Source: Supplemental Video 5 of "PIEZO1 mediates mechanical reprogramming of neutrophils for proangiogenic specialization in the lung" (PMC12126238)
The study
The authors compare neutrophil behaviour, calcium signalling and gene expression between mouse tissues, and test what the mechanosensitive ion channel PIEZO1 does in these cells, using intravital imaging and in vitro devices.

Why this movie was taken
It is part of the in vitro work with a microfluidic device built to mimic the branching lung microvasculature. Mouse bone marrow neutrophils were labelled with CellTracker Green CMFDA (green, a whole-cell dye, not a calcium sensor) and pumped through the device (PDMS bonded to glass). The genotype is not stated for this movie. Single panel: green fluorescence over a grey transmitted-light view of the channel network; the minimum gaps are 5 µm, narrower than the cells. The flow direction is not stated. The printed clock runs from 0:00.000 to 12:00.755, read as minutes:seconds, over 333 frames (about 2.2 s apart if evenly spaced). A scale bar is drawn, but its length is not given for the movie.

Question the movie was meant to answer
How do neutrophils move through the narrow channels, and what shapes do they take on the way?

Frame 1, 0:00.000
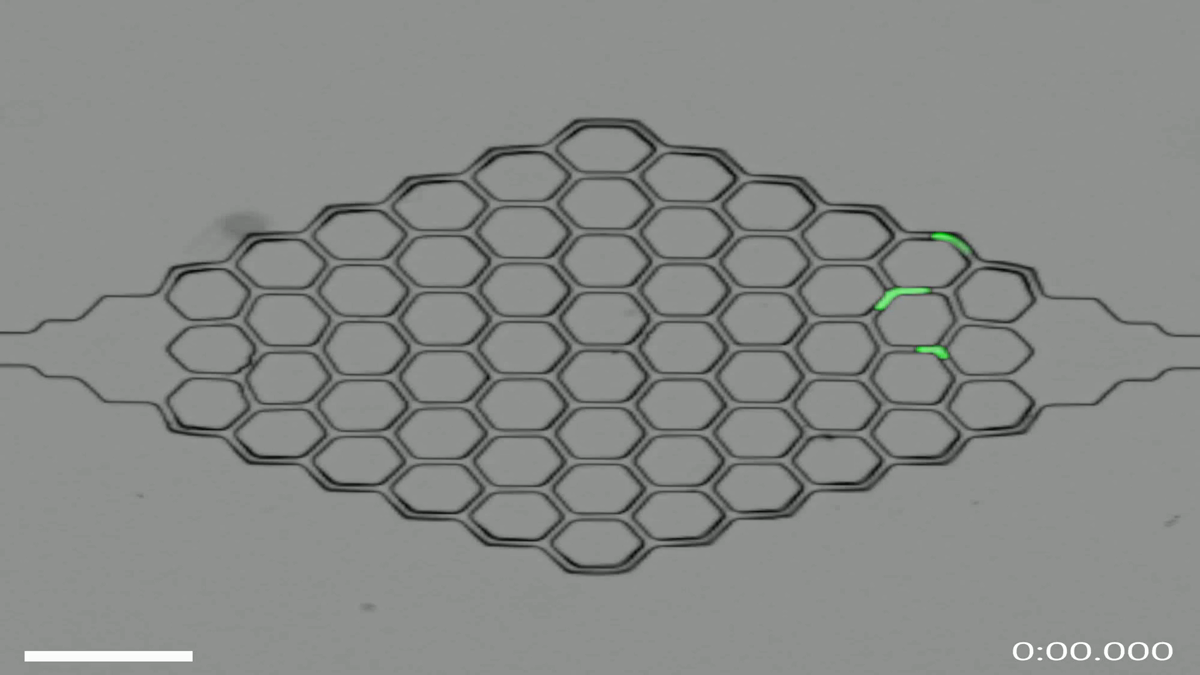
Neutrophils have to deform to cross the lung's capillary bed, where many segments are narrower than the cells, and this device isolates that mechanical task. Its hexagonal posts leave a branching mesh of channels with gaps down to 5 µm, and blood flow is replaced by pumped fluid, with no endothelium or red cells. From other work, a neutrophil can fit because its lobed nucleus is pliable, its folded membrane holds spare area, and its cortical actin yields and remodels under load. Stretching of the membrane can also open PIEZO1 and admit calcium, but CMFDA fills the cytoplasm and so reports only cell shape and position here.

Three labelled bodies, probably single neutrophils, are already confined near one end of the mesh, while the rest holds no labelled cells. None is round: each is drawn out into a sausage that fills its channel, and all three bend around a corner where channels meet. The longest spans parts of two segments, so it may be one highly stretched cell or two in file. Their shape is therefore set largely by the walls, though active crawling could contribute. A single frame cannot show whether they are moving or lodged, or which end leads; the coming frames should tell, along with which branch each takes.

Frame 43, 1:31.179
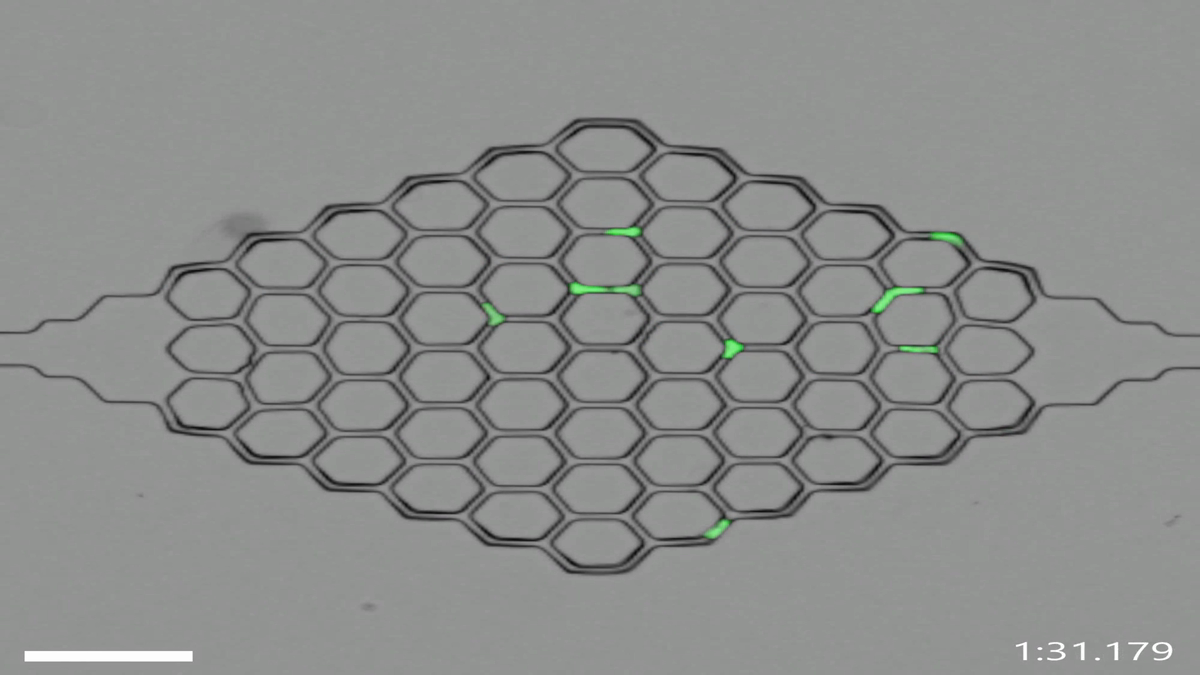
Neutrophils are being carried in from the end where the first three sat, and their transit is stop-and-go. Between 0:20 and 0:24 five appear deep in the mesh, and by 0:37 others are near the far end, so free passage takes seconds. Several then stall for a minute or more. The longest original body stays bent around its corner, while the smallest slides off its corner into the adjoining segment, becoming thin and straight; a newcomer packs in behind it at 0:52 and leaves by 0:59 without freeing it.

Junctions look like the slow step. One arrival goes from a crescent to a wedge filling a three-way junction and stays there. Another wedge gradually draws out into a narrow segment, thin end leading downstream. Probably driving pressure squeezes cytoplasm forward while cortex and nucleus resist, and a plugged segment diverts fluid to parallel channels. The central dumbbell is two cells in file: a dimmer one arrives from a side branch and packs in behind by 0:43.

The wedge farthest downstream, in place since 0:37, loses about a third of its dye signal by 1:31 with little change in outline, while a neighbour keeps its own. It may be leaking dye through a damaged membrane, though a change in depth could look similar.

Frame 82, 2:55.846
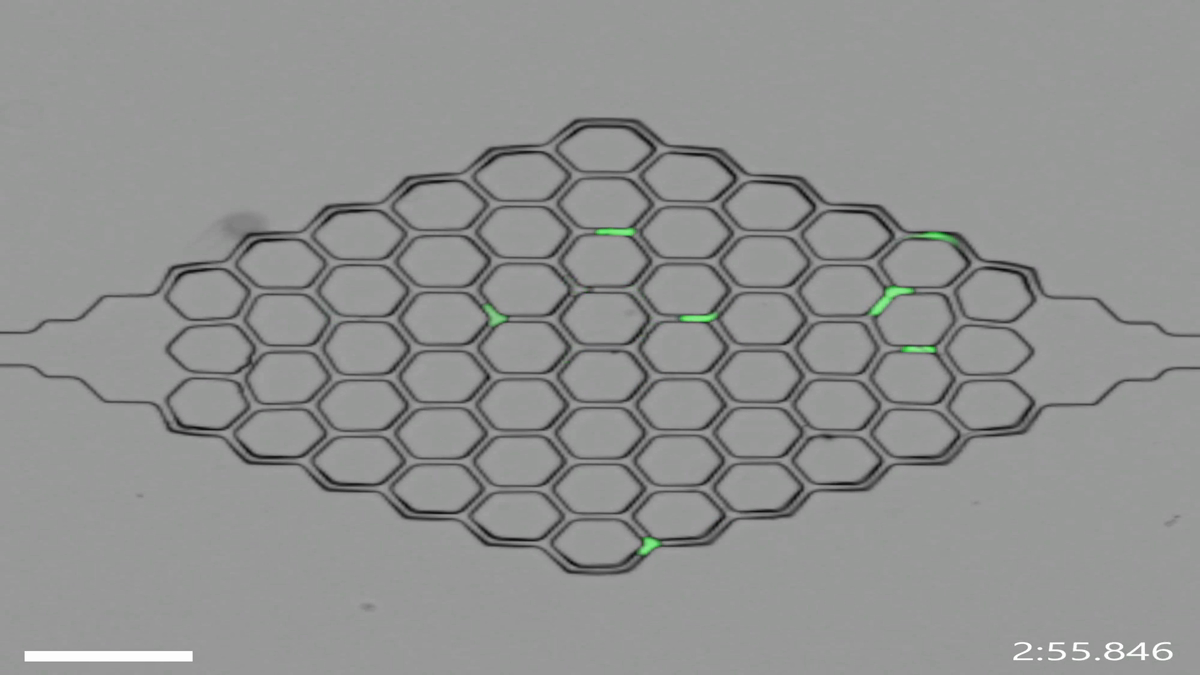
Neutrophils keep advancing in jumps separated by long holds, and arrivals and plugs redirect one another. The mid-mesh wedge leans into its onward branches by 1:59 and sits there as a crescent. At 2:32 a newcomer arrives at the neighbouring junction with its front already entering the next segment; two seconds later the crescent is gone, one straight body fills that segment and another lies deeper. The straight cell is probably the newcomer, and its arrival may have changed the local pressure enough to free the crescent, although the identities are not certain. The cell on the mesh edge jumps one segment to a junction by 1:59, then holds as a wedge.

The two central cells draw apart by 2:28. The dimmer rear cell then backs out: from 2:36 its end turns into the other branch at its upstream junction, and by 2:40 it lies in a neighbouring channel, bypassing the plug. It moves on by 2:47, and the bright wedge is gone by 2:49. Probably fluid diverted around the plug pulled the follower with it.

Junctions are not the only slow step: the smallest cell stays in its straight segment, suggesting wall friction, adhesion or weak local pressure. The longest body slowly shifts into its oblique branch.

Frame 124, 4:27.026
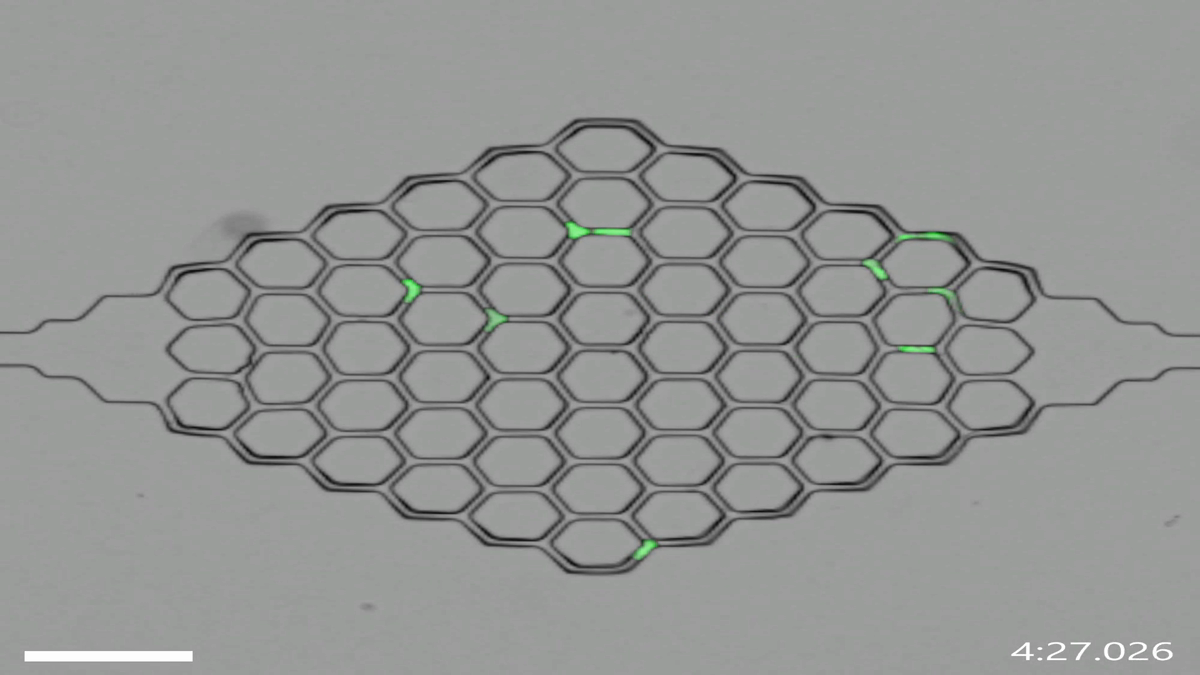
The neutrophils still alternate long holds with rapid relocations, and two can share one stretch of the mesh. The "longest cell" proves to be two in file: by 3:11 a constriction separates them, and at 3:13 the front one has left through the oblique branch while the rear one turns into the other branch at that junction. Their dye signals add up to that of the original body. In other devices, a neutrophil raises the flow resistance of the channel it enters and the next tends to take the alternate branch (PMC7220926), although those cells were crawling toward chemoattractant.

By 3:18 a second body has joined the upper mid-mesh cell, just as the released front cell vanishes from its last position, so it is probably that cell; the pair then holds. The lower-edge wedge draws out into an onward segment by 3:41, again reshaping before leaving.

The central straight cell holds until 4:03. A body lies farther downstream at 4:05 and several channels farther on at 4:07, becoming a junction wedge by 4:16, so one release probably carried it across much of the mesh in about 4 s. An arrival holds beside the inlet from 4:01 to 4:25. The smallest cell and the dim mid-mesh wedge remain stuck, suggesting that local pressure, fit or adhesion governs each release.

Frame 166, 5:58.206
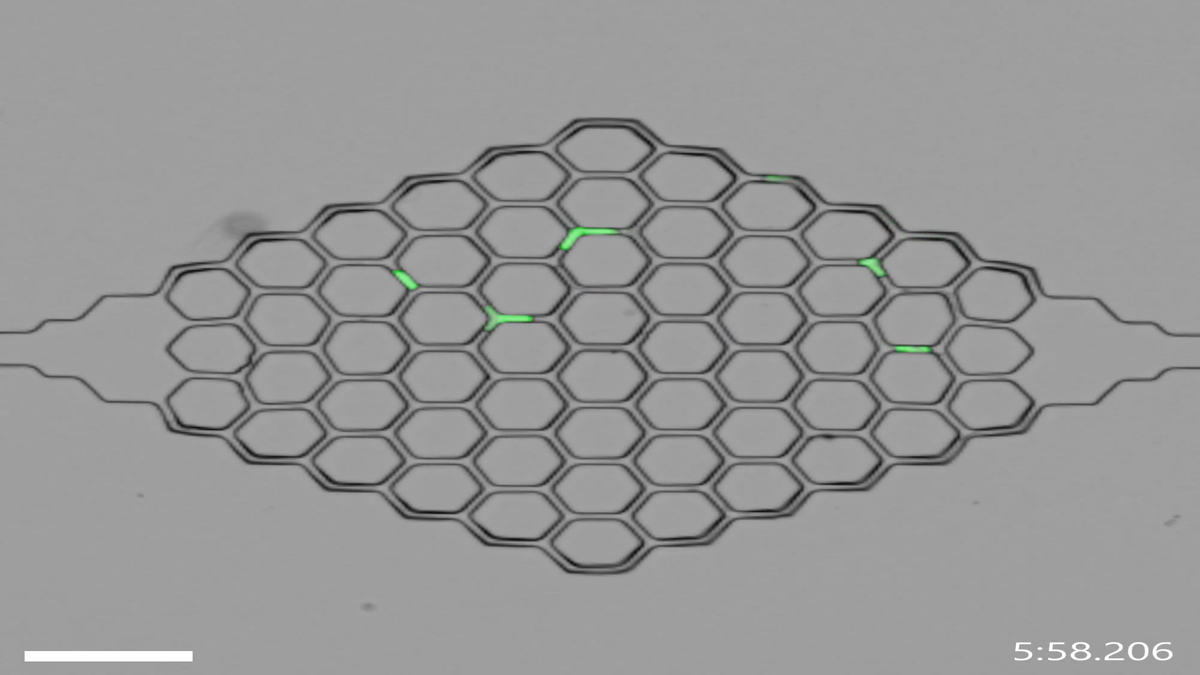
The neutrophils show two regimes: slow, creeping reshaping at junctions, and escapes too fast to catch at this sampling. The most downstream wedge turns into one oblique branch between 4:27 and 5:12, becomes a short rod, then almost stops, so committing to a branch does not guarantee release. The lower-edge cell slides along its segment by 4:57 and is gone by 5:00. The smallest cell, static until now, begins to creep downstream.

The upper mid-mesh pair closes its gap, and by 5:43 the front body has bent from a wedge into one onward branch while the rear still fills the segment behind. Probably the front cell's cortex and nucleus give way slowly under steady pressure.

A tapered cell appears by 5:27 at the junction below, leaning into one branch. By 5:36 its front has swung into the other, and at 5:39 it is gone and a straight body queues behind the dim wedge, in the segment that second branch feeds. It is probably the same cell, so a neutrophil can abandon one branch for another before moving on. The dim wedge does not yield to this follower. The upper-edge cell leaves by 5:58, when a faint body appears farther along that edge, possibly the same cell.

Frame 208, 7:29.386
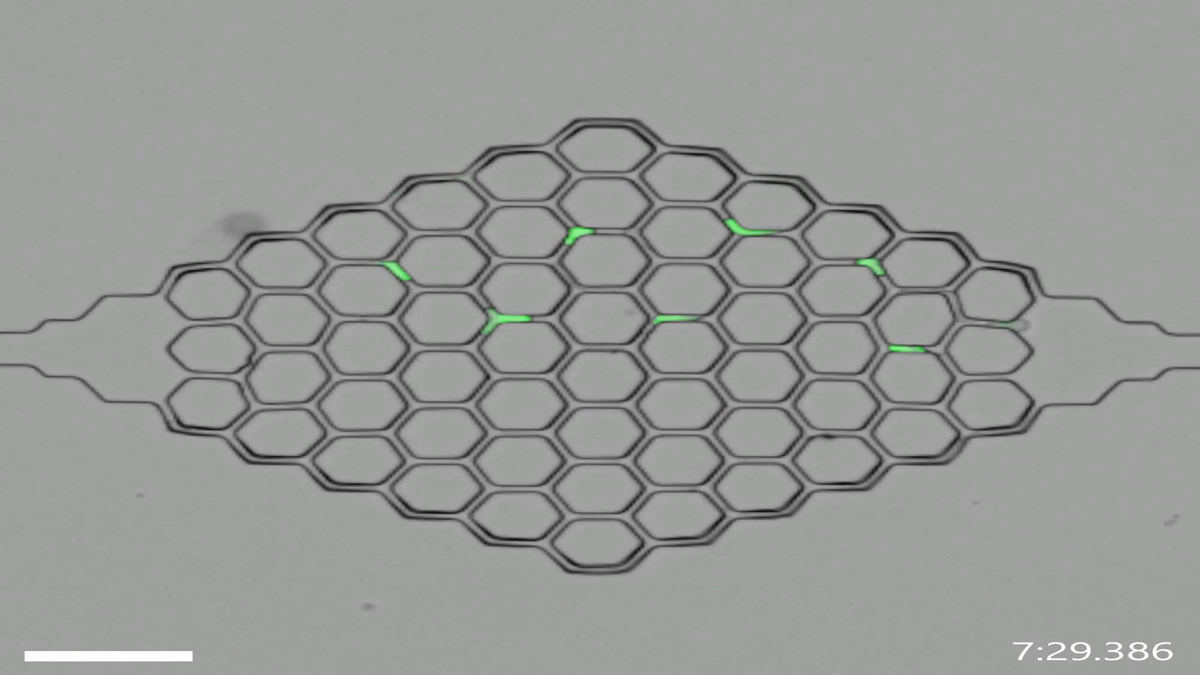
The neutrophils that look lodged are mostly creeping, so a hold can be very slow passage rather than arrest. The smallest cell slides downstream by nearly a fifth of its length over 90 s, and the most downstream rod advances towards its next junction. Steady pressure against wall friction would explain this, though active crawling is possible.

In the upper mid-mesh pair, the front cell leaves by 6:07. Its follower lingers in the segment, then reaches the junction by 6:43 and bends into the same branch, so losing the cell ahead did not free it at once. Closely paired chemotaxing neutrophils usually take alternate branches (PMC7220926); here the leader had already cleared its branch. The dim wedge and its follower remain jammed.

A straight cell appears mid-mesh at 6:39 and edges forward, its leading end widening at the junction by 7:29, probably because the cytoplasm has more room there. Two large arrivals at 7:14, one by the inlet and one on the upper edge, are gone by 7:21 and 7:25. At 7:25 a body with a tapered trailing end appears on the other side of the post beside the edge arrival, and then curves into a branch. It may be the edge arrival diverted around that post, since no other candidate was visible 2 s before, but a fast newcomer is possible.

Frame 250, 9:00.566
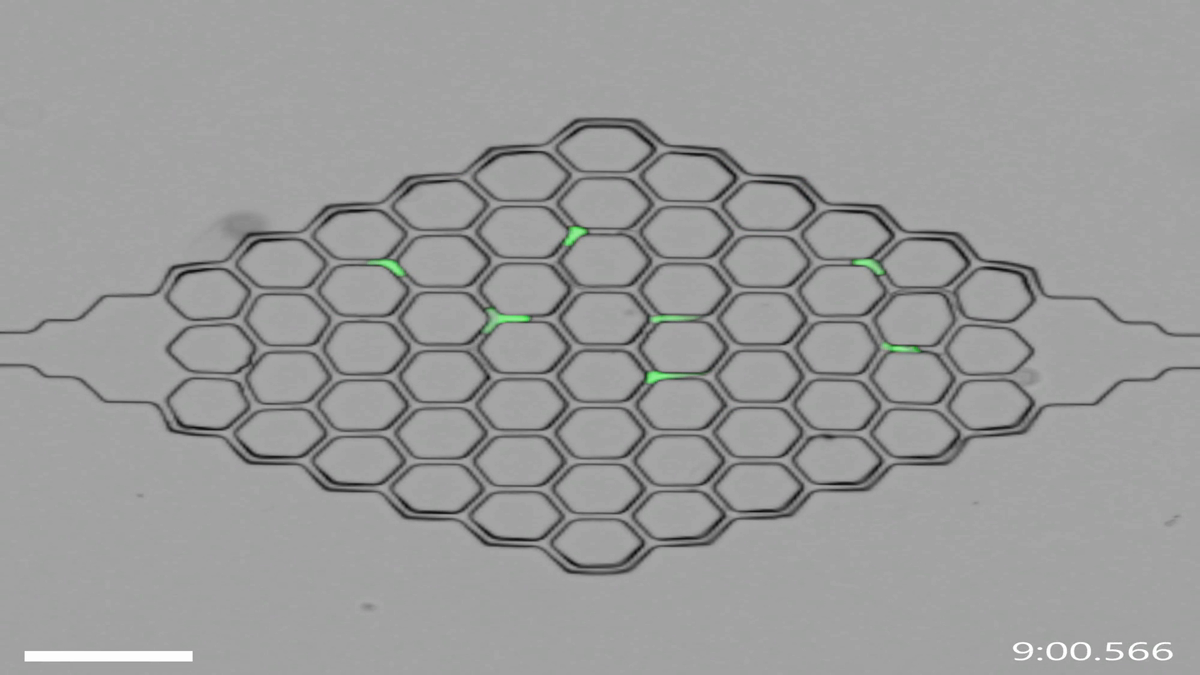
The neutrophils show that entering a branch is not a final commitment. The curved cell with the tapered trailing end reaches slightly farther into its oblique branch by 7:40, then its front withdraws between 7:44 and 8:08, leaving a wedge at the junction. Over the same period the straight mid-mesh cell also slips back a little, advancing again from 8:24, whereas the most downstream rod and the smallest cell keep creeping forward. A local shift in pressure between parallel routes could move two neighbours together in this way; cortical recoil or active retraction would have to coincide in both.

At 8:28, while that wedge is still in place, a bright cell with a long, thin tail appears several channels away, so it is a newcomer. The wedge is gone 2 s later. The newcomer's front slowly fills the next junction and leans into one branch while the tail stays drawn out behind, probably because the channel holds the rear as the front is pushed ahead.

Elsewhere, slow creep continues: the most downstream rod bends around its next junction, the upper mid-mesh follower moves more of its body into its chosen branch, and the smallest cell slides a little farther. The dim wedge and its follower stay jammed.

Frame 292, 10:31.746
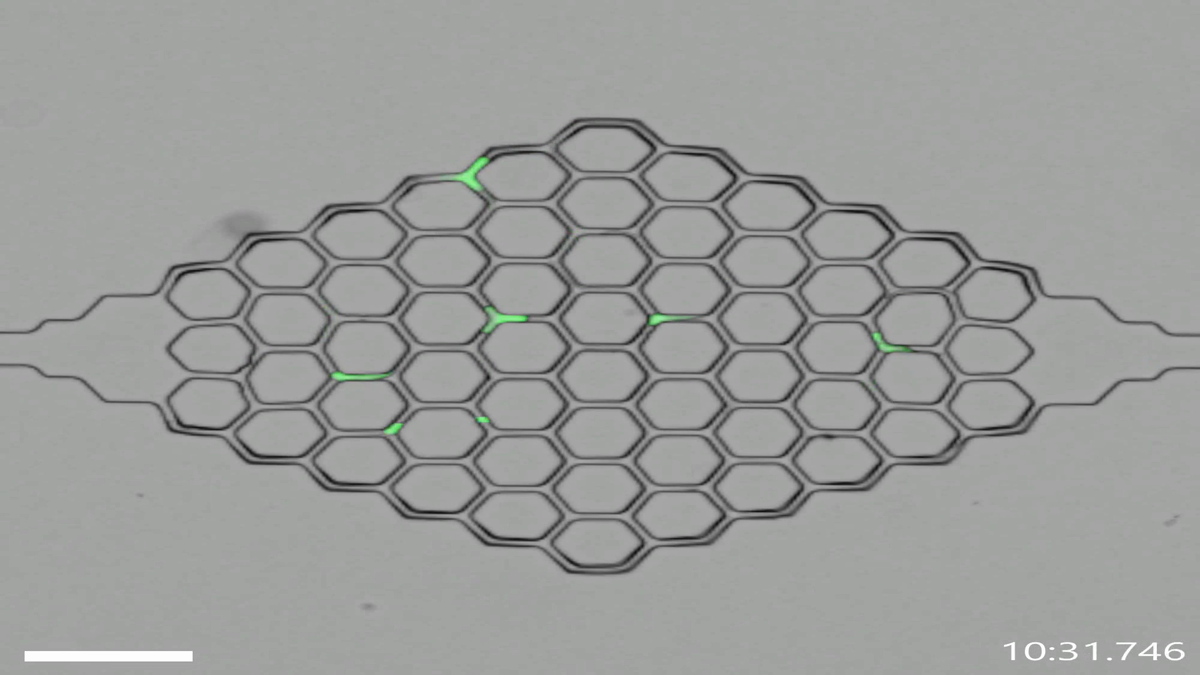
The neutrophils' holds can end abruptly after many minutes. The longest-held bent cell near the inlet is gone by 9:15. At 9:29 a large newcomer packs in behind the thin-tailed cell, filling its segment, and by 9:33 both are gone, so a push or added pressure from behind probably released it.

The mid-mesh cell above them curls its front into the lower branch from 9:09, farthest at about 9:35, then withdraws it to a wedge by 10:16. That branch meets the outlet of the segment cleared at 9:33, so restored flow there could have pushed the front back, although active retraction remains possible.

The most downstream rod shifts into its onward segment by 9:46 and leaves by 9:55. The upper mid-mesh follower leaves by 10:30. The smallest cell, after creeping along its segment, finally bends into an oblique branch.

On the upper edge, a large three-pronged body at 10:16 is gone 2 s later. At 10:27 a smaller cell comes up a lower channel into the same junction, and by 10:31 the body there has about doubled in signal and again has three prongs. This junction receives two channels and has one way onward, so two cells have probably met there and jammed. Two small bodies seen only at 10:31 are probably cells caught in motion.

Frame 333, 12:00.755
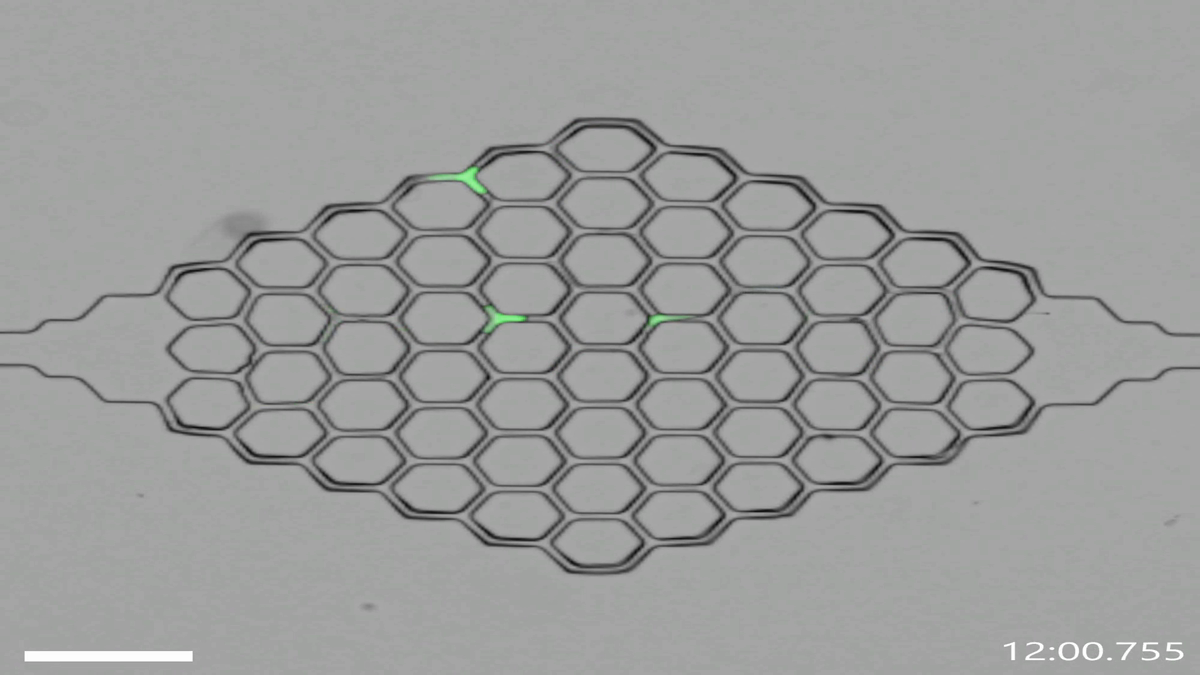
The neutrophils again show that arrivals can clear some cells while neighbours stay lodged. At 10:38 a cell packs in behind the smallest cell, and 2 s later about two thirds of the signal at that corner has gone. A dim strand with a separate tip remains for 40 s while at least two other cells pass the same corner, so it is probably a fragment left behind, or a cell that lost most of its dye. Neutrophil pieces without nuclei have been reported in inflamed lung capillaries (PMC13419584, a preprint), but nuclei are not labelled here. A large newcomer waits just upstream from 11:00, spreads into three prongs over that corner by 11:15, and by 11:24 it and the strand are gone.

A body deep in the mesh at 11:24 then moves in successive frames to a far downstream junction by 11:30, where it holds as a wedge before leaving at about 11:45.

Three sites stay occupied at 12:00. The dim wedge barely changes. The mid-mesh cell pushes its front into the lower branch again at 10:53 and draws part of it back after 11:37, although the segment below is already open, so that segment's clearance cannot explain every withdrawal. In the upper-edge jam, one upstream arm shortens by about two thirds while the front extends into the single onward channel. Flow, fit and adhesion could all explain why these cells persist.

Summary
Neutrophils wider than the gaps cross this mesh by deforming, probably as driving pressure works against cortical tension, nuclear stiffness and wall friction. Their transit is stop-and-go. Some cells appear deep in the mesh within about 4 s (0:20–0:24), whereas others hold for minutes. The first bodies are already elongated and bent around corners at 0:00, and the longest proves to be two cells in file (3:11–3:13). Later arrivals often become wedges at three-way junctions, then lean into a branch before leaving, as the front cell of the upper mid-mesh pair does between 5:27 and 6:07.

Many holds are slow creep: the smallest original cell creeps along its segment from about 4:27, bends by 10:31 and is mostly cleared at 10:40, leaving a dim strand. Cells also queue and reroute: a follower backs out around a plug at 2:36–2:40, while the upper mid-mesh follower takes its predecessor's branch by 6:43. Entry can reverse: one cell swaps branches at 5:27–5:36, and fronts withdraw at 7:44–8:08 and 9:40–10:16. At 12:00 three sites remain occupied, including a junction filled by a dimming wedge since 0:37.

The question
The movie answers the question partly. It shows the shapes well: bent sausages (0:00), straight rods and junction wedges (2:56), a bent front cell with its follower behind and a wedge with a queued cell (5:58), long-tailed cells (9:00), and three-pronged bodies (10:31, 11:19), at least one of which is probably two cells jammed where channels meet. It also shows that neutrophils move in rapid jumps separated by holds or creep, and that junctions are common but not exclusive stopping places. The fastest crossings take a few frames at most, so speed, in-flight shape and some identities are uncertain. CMFDA does not show the nucleus, cortex or calcium, and with genotype unstated the movie cannot test PIEZO1.

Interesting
1. Neutrophils differ greatly in hold time: one wedge plugs its junction for over 11 minutes while others pass. It lost about a third of its dye signal in its first minute there, and a neighbour did not, so it may be a damaged cell; size, adhesion or low local pressure could also hold it. The hold and dimming are clear; the cause is not. Add a membrane-integrity dye and flow tracers, and compare stiffness and adhesion blockade.

2. Fronts can withdraw from a chosen branch (7:44–8:08, 9:40–10:16). In the first case a neighbour slips back at the same time, which favours a local pressure shift; in the second, withdrawal follows clearance of an adjoining segment. But the same cell withdraws again after 11:37 without that trigger, so active actomyosin retraction remains possible. Compare myosin-inhibited cells with controls under measured, constant pressure, imaging actin and the nucleus.

3. Lodged cells sometimes leave within seconds of another packing in behind (9:29–9:33, 10:38–10:40), suggesting that neighbours help clear blockages, at the possible cost of leaving a fragment. Confidence is moderate to low: a packing cell at 0:52 did not free the smallest cell, and the dim wedge has kept its follower since 5:39. Use two dye colours, a nuclear label, faster imaging and different cell densities, and compare release rates with and without followers.

